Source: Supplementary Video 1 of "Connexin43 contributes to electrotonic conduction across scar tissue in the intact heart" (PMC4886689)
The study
The authors make scars in the ventricles of adult mice, let them heal for 30 days, and use optical mapping, microelectrodes and simulations to test whether the non-muscle cells of the scar are electrically connected to the surrounding heart muscle, and whether the gap junction protein Cx43 matters.

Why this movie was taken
It is the control heart (Cx43 not deleted; littermate controls were Cx43 flox/flox, Cre-negative), for comparison with a heart lacking Cx43 in Fsp1-positive non-muscle cells. The isolated, perfused heart has a scar on the right ventricular free wall and is stained with the voltage dye di-4-ANEPPS. Blebbistatin stops contraction; flecainide suppresses action potentials. A suction electrode (1.2 mm outer diameter) on muscle about 1 mm from the scar border delivers current pulses (5 ms pulse every 10 ms). One panel, one complete pulse cycle. Blue and purple: voltage at rest; red and orange: voltage response. Recorded at 1000 frames per second; playback timing is not stated. No scale bar, clock, or scar or electrode label in the frames.

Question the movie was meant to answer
Where on the heart surface, if anywhere, does membrane voltage change during a current pulse, and how does the change vary across the surface?

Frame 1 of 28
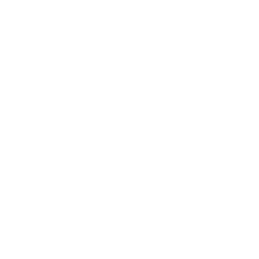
This is a living, perfused mouse ventricle carrying a 30-day-old scar. Its myocytes are joined end to end and side to side by gap junctions, largely Cx43, so current injected into one cell leaks into its neighbours. The scar is mostly collagen, with fibroblasts and other non-muscle cells that have replaced dead muscle, and Cx43 is intact in all of them here. Flecainide blocks the sodium current, so action potentials should not regenerate the signal; any voltage change should be passive, fading with distance as current escapes across membranes. The experiment asks whether that passive spread enters the scar, which would require a conducting path through cells there.

The tissue is already polarised in this frame, so a pulse is probably under way, or an earlier one is still decaying. Membrane voltage is displaced in a horseshoe, strongest at two spots along one arm and weaker along the other, and falls to near rest across most of the ventricle, as expected for electrotonic spread. The unevenness suggests unequal coupling, fibre direction or surviving muscle. The core enclosed by the horseshoe reads at rest or below; it may lie under the electrode, which would hide the dye signal, or be oppositely polarised. Scar and muscle cannot yet be told apart.

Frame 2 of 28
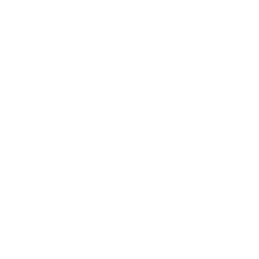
The current pulse is on and the cells are still charging: the voltage response has deepened, so frame 1 was not simply an earlier response decaying. Both strong spots along one arm of the horseshoe have risen, and the weaker arm has risen too. The response grew mostly in place, with only a slight widening of its fringe and no travelling front. That fits injected current charging membrane capacitance through coupled cells, with flecainide suppressing regenerative firing, although two frames cannot exclude a small active contribution.

The enclosed core has also moved up from its below-rest reading, and the gap between the arms has partly filled. This weakens the idea of a steadily opposite polarisation in the core. It could instead be an electrode-shadowed patch receiving scattered fluorescence from its neighbours, or poorly coupled tissue charging weakly. The distant ventricle shows only flicker, so the response remains local. Whether any of the responding tissue is scar is still unresolved.

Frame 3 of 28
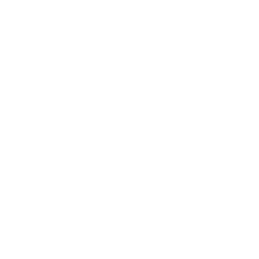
The pulse has probably just switched off, and the tissue is relaxing while charge redistributes through its gap junctions. The strong arm of the horseshoe has lost about a fifth of its voltage and its tail has faded, while the weaker arm has lost about an eighth, so most of the charge is still there. Over the same interval the enclosed core has jumped from near rest almost to the level of its surroundings, and the gap between the arms has partly filled.

Opposite changes in neighbouring tissue suggest that the current was holding the core down. In bidomain models, unequal conductivity along and across fibres makes an anode hyperpolarise the tissue beneath it and depolarise regions on either side (PMC4461281), a layout resembling this core and its two arms, although the polarity used here is not stated. A stimulus artefact in the core signal ending with the pulse is an alternative. Contrary to my last note, opposite polarisation of the core is plausible again, and a fixed electrode shadow alone cannot explain it. The fringe has not advanced, so the response remains passive in character.

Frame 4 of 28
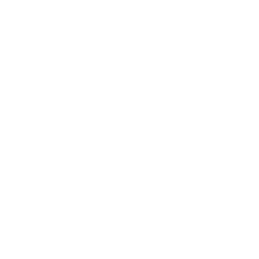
The polarised muscle is now discharging: both arms of the horseshoe have dropped, the strong one by about a third and the weaker by about a quarter, and the fringe has drawn in slightly. This supports the pulse having ended, with charge leaking out through membranes and spreading through gap junctions. Because the highest voltage falls fastest, the two arms are now nearly equal.

The core behaves differently. It has risen by roughly a quarter while the arms fell, and its lower part is now the most depolarised spot in view. A patch on the inner flank of the strong arm, part of its brightest tissue during the pulse, has lost more than half its voltage, so the arm's crest now lies slightly farther from the core.

Simple charge flow from the arms cannot lift the core above them, so my last explanation is incomplete. Charge may be arriving from deeper muscle, unequal conductivity along and across fibres may be reshaping the recovery, or a small active response may have survived flecainide. An electrode-related optical artefact also remains possible. No front leaves the core, so nothing here indicates a propagated action potential.

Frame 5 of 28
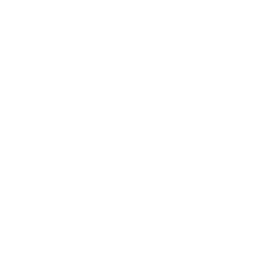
The coupled tissue is now repolarising quickly: the strong arm has lost nearly two thirds of its remaining voltage and the weaker arm about half, the outlying spot has nearly faded, and the outer fringe has drawn in with no wave moving outward. This is what passive membranes do once current stops, and it strengthens the case that the pulse is over. The decay is uneven, however. The inner flank of the strong arm, among the most strongly polarised tissue two frames ago, has emptied first and already reads at rest, with one patch slightly below. What remains of each arm is therefore a crest lying farther from the core.

The core has lost only about a tenth, so it now stands out as an island with a shoulder toward the weaker arm. That corrects my frame 3 idea: charge crossing the emptied flank from the strong arm cannot be sustaining the core. Surviving deeper polarisation, a local residual active response or slow recovery beside the electrode could do so. The core's compact shape also leaves an electrode-related optical artefact possible, so the fading arms are the safer guide to electrotonic spread. Whether they include scar remains unknown.

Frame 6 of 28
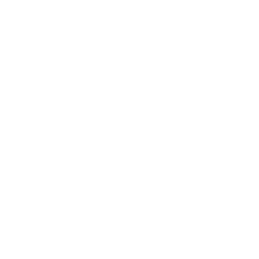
The coupled muscle of the arms has now returned almost to rest: the strong arm is a faint trace along its outer edge, and the weaker arm has merged with the background flicker. The charge has leaked away within a few frames, with no wave leaving the area, as expected for passive discharge with flecainide on board.

The strong arm's inner flank, including tissue near its two former peaks, has gone well below the displayed resting level in two joined lobes, so the slight dip in frame 5 was the start of a larger fall. The tissue that was charged most is thus the tissue that now reads lowest. Passive membranes should discharge only to rest, so either something pulls them lower, such as reversed current at pulse break or an electrode-edge artefact, or the display's zero is set above their true resting level.

The core keeps most of its voltage while its shoulder shrinks. Such persistence beside discharged muscle makes simple passive storage unlikely. Because the core read low during the pulse, its raised level may likewise partly reflect how resting voltage was set for display, which would weaken my idea of a residual active response.

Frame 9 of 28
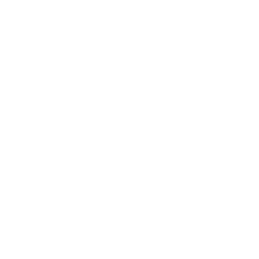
The next current pulse has begun, and the coupled tissue is being polarised again. Over the first part of this interval the muscle was still discharging: the undershoot on the inner flank of the strong arm deepened, and the core lost about a third of its raised level before any tissue had recharged. Then, between one frame and the next, the horseshoe returned faintly while the core dropped from the highest reading in view to below rest, and by frame 9 both arms, the bridge between them and the outlying spot had strengthened. The same footprint suggests a fixed pattern of current delivery and coupling, while the distant ventricle stays near rest with no sign of a propagated action potential.

The core's polarity therefore reverses with the drive, which weakens slow recovery or residual excitation as explanations. In bidomain models, unequal conductivity along and across fibres produces such oppositely polarised neighbours, but an electrode artefact remains possible.

The undershooting flank swung just as abruptly the other way and is now among the most charged tissue. This near-mirror reversal at both sites fits a displayed zero set between the extremes of the cycle, so the undershoot and the core's raised level may partly be offsets from that zero. Reversed current at pulse break would also fit. Scar involvement remains unresolved.

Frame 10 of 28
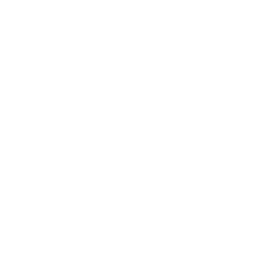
The coupled cells are still charging under the pulse. The strong arm's two spots have climbed to the highest levels since the response returned, the bridge and weaker arm have risen with them, and the outlying spot has strengthened. The surrounding fringe is now broader, notably beyond the weaker arm and the upper end of the strong arm. Cable theory predicts this: nearby membranes charge first, and more distant ones fill later and to lower voltage as current passes through gap junctions and leaks away. The peaks stay in place and the far ventricle remains near rest, so there is still no sign of a propagated action potential.

The core remains below rest, but it has risen slightly and its tail between the arms has partly filled. My frame 9 mirror-reversal idea therefore holds only for the initial swing. A fast opposite deflection, from the electrode or unequal conductivity, is probably being offset by slower depolarisation from neighbouring tissue or by their scattered fluorescence.

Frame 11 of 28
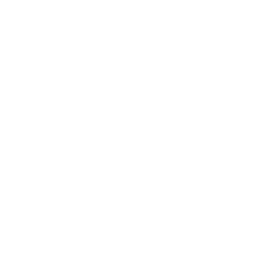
The coupled cells are still charging, and the voltage is becoming more continuous between the sites that responded first. The strong arm's upper spot has reached its highest level since the response returned, and the muscle between its two spots has risen until they nearly merge. The weaker arm has strengthened along its length, and the outlying spot is now joined to the strong arm by raised tissue. Cells between the peaks are probably filling through gap junctions, although directly injected current may also reach them. The fringe has widened only modestly and the far ventricle stays near rest, as expected for electrotonic spread.

The core has climbed from below rest to slightly above it, while staying lower than its surroundings. Its rise looks at least as large as the arms', so the scattered fluorescence I suggested in frame 10 is unlikely to explain it alone. Slower charging from neighbouring or deeper cells, or a fading electrode artefact, fits better. Whether scar cells take part remains unresolved.

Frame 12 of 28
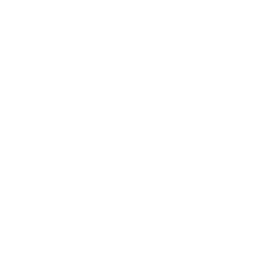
The pulse has probably just switched off again, because the coupled cells have begun discharging in the same pattern as in frame 3. The strong arm has lost about a fifth to a quarter of the voltage at its two peaks, while the weaker arm, which charged less, has lost under a tenth. The outlying spot has weakened too, and the outer fringe is nearly unchanged, as expected if more distant membranes lag behind those nearest the current.

As the strong arm falls, the core jumps to nearly the level of its surroundings, and a raised band now reaches into it from the strong arm's lower spot. Slow charging alone, which I favoured in frame 11, cannot explain this jump at the moment the arms lose drive. More likely a fast, opposite deflection is released at pulse break, uncovering slower depolarisation beneath. The background flicker differs from that in frame 3, so this is a second pulse rather than a replay, and the repeat ties the core to the drive and argues against chance residual excitation. Opposite polarisation and an electrode artefact still cannot be separated.

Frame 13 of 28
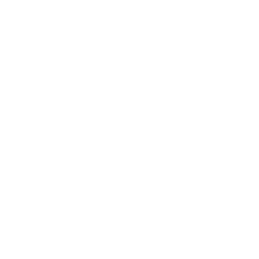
The coupled cells are discharging now that the drive has probably ended. The strong arm has lost the most voltage, including its former peaks, and is now about level with the weaker arm, which has lost about a quarter, while the outlying spot and outer fringe have weakened less. Cells nearest the injected current can lose charge both through their membranes and through gap junctions into less polarised neighbours, so the steepest gradients flatten first.

The core's lower part holds and its upper part fills in, making a compact island joined to the weaker arm. The band that linked it to the strong arm's lower spot has collapsed, and the strong arm's inner flank, strongly charged two frames ago, is now a trough lower than both sides, so surface flow across it cannot be feeding the core. An abrupt release at pulse break, my frame 12 idea, is therefore incomplete; a slower tail, deeper charge or an electrode artefact may contribute. This closely repeats frame 4 after a second pulse, so the whole sequence is locked to the drive.

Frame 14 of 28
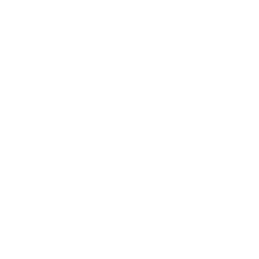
The coupled muscle is now discharging rapidly. Both arms of the horseshoe, the bridge between them and the outlying spot have fallen toward rest together, and the outer fringe has drawn in with no outward wave, as passive leak predicts. The weaker arm's decay has steepened over three frames, from under a tenth lost, to about a quarter, to about half, trailing the strong arm. A single passive membrane would lose charge fastest at pulse break, so charge redistributed from the strong arm may have held the weaker one up briefly, or the signal may be smoothed in time.

The inner flanks empty first, so what remains of each arm lies farther from the core than it did at peak drive; along the strong arm the shift is about a third of the core's width. The core keeps nearly all its voltage, with a shoulder over the weaker arm's former inner peak. The trough beside it, formerly part of the strong arm's crest, has reached rest in two patches, the lower one slightly below. Core and flank therefore diverge while the outer arms simply decay, so a stimulus-related effect still seems to overlie the electrotonic signal there. This repeats frame 5 after a separate pulse, which supports a response locked to the drive but does not separate tissue from electrode.

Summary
Heart muscle cells share injected current through gap junctions, largely Cx43, while their membranes store and leak charge. With flecainide suppressing action potentials, voltage should spread passively and fade with distance. In frames 1-2 the cells around a low-reading core charged in a horseshoe, strongest along one arm. At pulse break (frame 3) the arms began to fall while the core rose; by frame 6 the arms were near rest, the core stayed high and the strong arm's inner flank undershot. The next pulses repeated this, charging through frames 8-11 and 18-21 and decaying from 12 and 22. The background noise differs each time, so these are separate pulses, not a replay. The full cycle takes ten frames, which matches the 10 ms pulse interval at about 1 ms per frame; the first repeat comes after nine, probably because one frame is missing between 7 and 8.

The arms did not shrink in place: their inner flanks emptied first, so the crests lay farther from the core during decay. Frames 17 and 27, at the turn of the cycle, are uniformly at rest everywhere, even though the core read high and the flank low one frame earlier. That is probably the display's reference instant rather than true electrical rest. No propagating action potential appeared, and distant ventricle rose with the drive by no more than a few percent of the peak.

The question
The movie answers this partly. Voltage changed locally, in a horseshoe around the core with an outlying spot beyond the strong arm. In frame 11 it peaked at two spots on the strong arm, reached about two thirds of that along the weaker arm, and faded through a fringe to near rest; every pulse gave the same footprint. The core behaved oppositely to the arms, so voltage there is uncertain. The spread fits electrotonic coupling, and the authors' legend states that current changed potential in scar as well as muscle, but with scar and electrode unmarked the frames alone cannot show it. In later work with a similar preparation, voltage fell more steeply with distance in scar than in uninjured muscle (PMC7018966). This movie cannot test Cx43's role. In the authors' Cx43-deleted heart the response also surrounds a low spot flanked by two strong lobes, so that layout does not require Cx43 in the Fsp1-positive cells.

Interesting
First, the core dropped as each pulse began, crept up during it and jumped at its end, each jump mostly within two frames. Against the end-of-cycle frame, it falls well below zero during drive and overshoots only modestly afterwards, and the flank's undershoot disappears, so much of the high core and low flank is probably a display offset. The reversal itself is real in the signal. Bidomain models predict hyperpolarisation beneath an anode with depolarisation on either side (PMC4461281), which resembles this layout, but the polarity here is not stated and an electrode artefact is equally possible. Reversing polarity, ratiometric imaging and a microelectrode in the core would test it.

Second, the crests lay farther from the core during decay. Distant cells may discharge later as charge crosses gap junctions, or a stimulus-linked signal and the display offset may erase the inner edge. I am sure of the shift and unsure of its meaning. Compare pixel time courses, re-referenced to a recording without pulses, with a bidomain simulation.

Third, the horseshoe was uneven, with hot spots and an outlying spot, and identical from pulse to pulse. Surviving muscle strands, fibre direction or patchy coupling could steer current, as could uneven electrode contact. The unevenness is clear; the tissue explanation is a guess. Move the electrode, then register maps to collagen, myocyte and Cx43 staining.

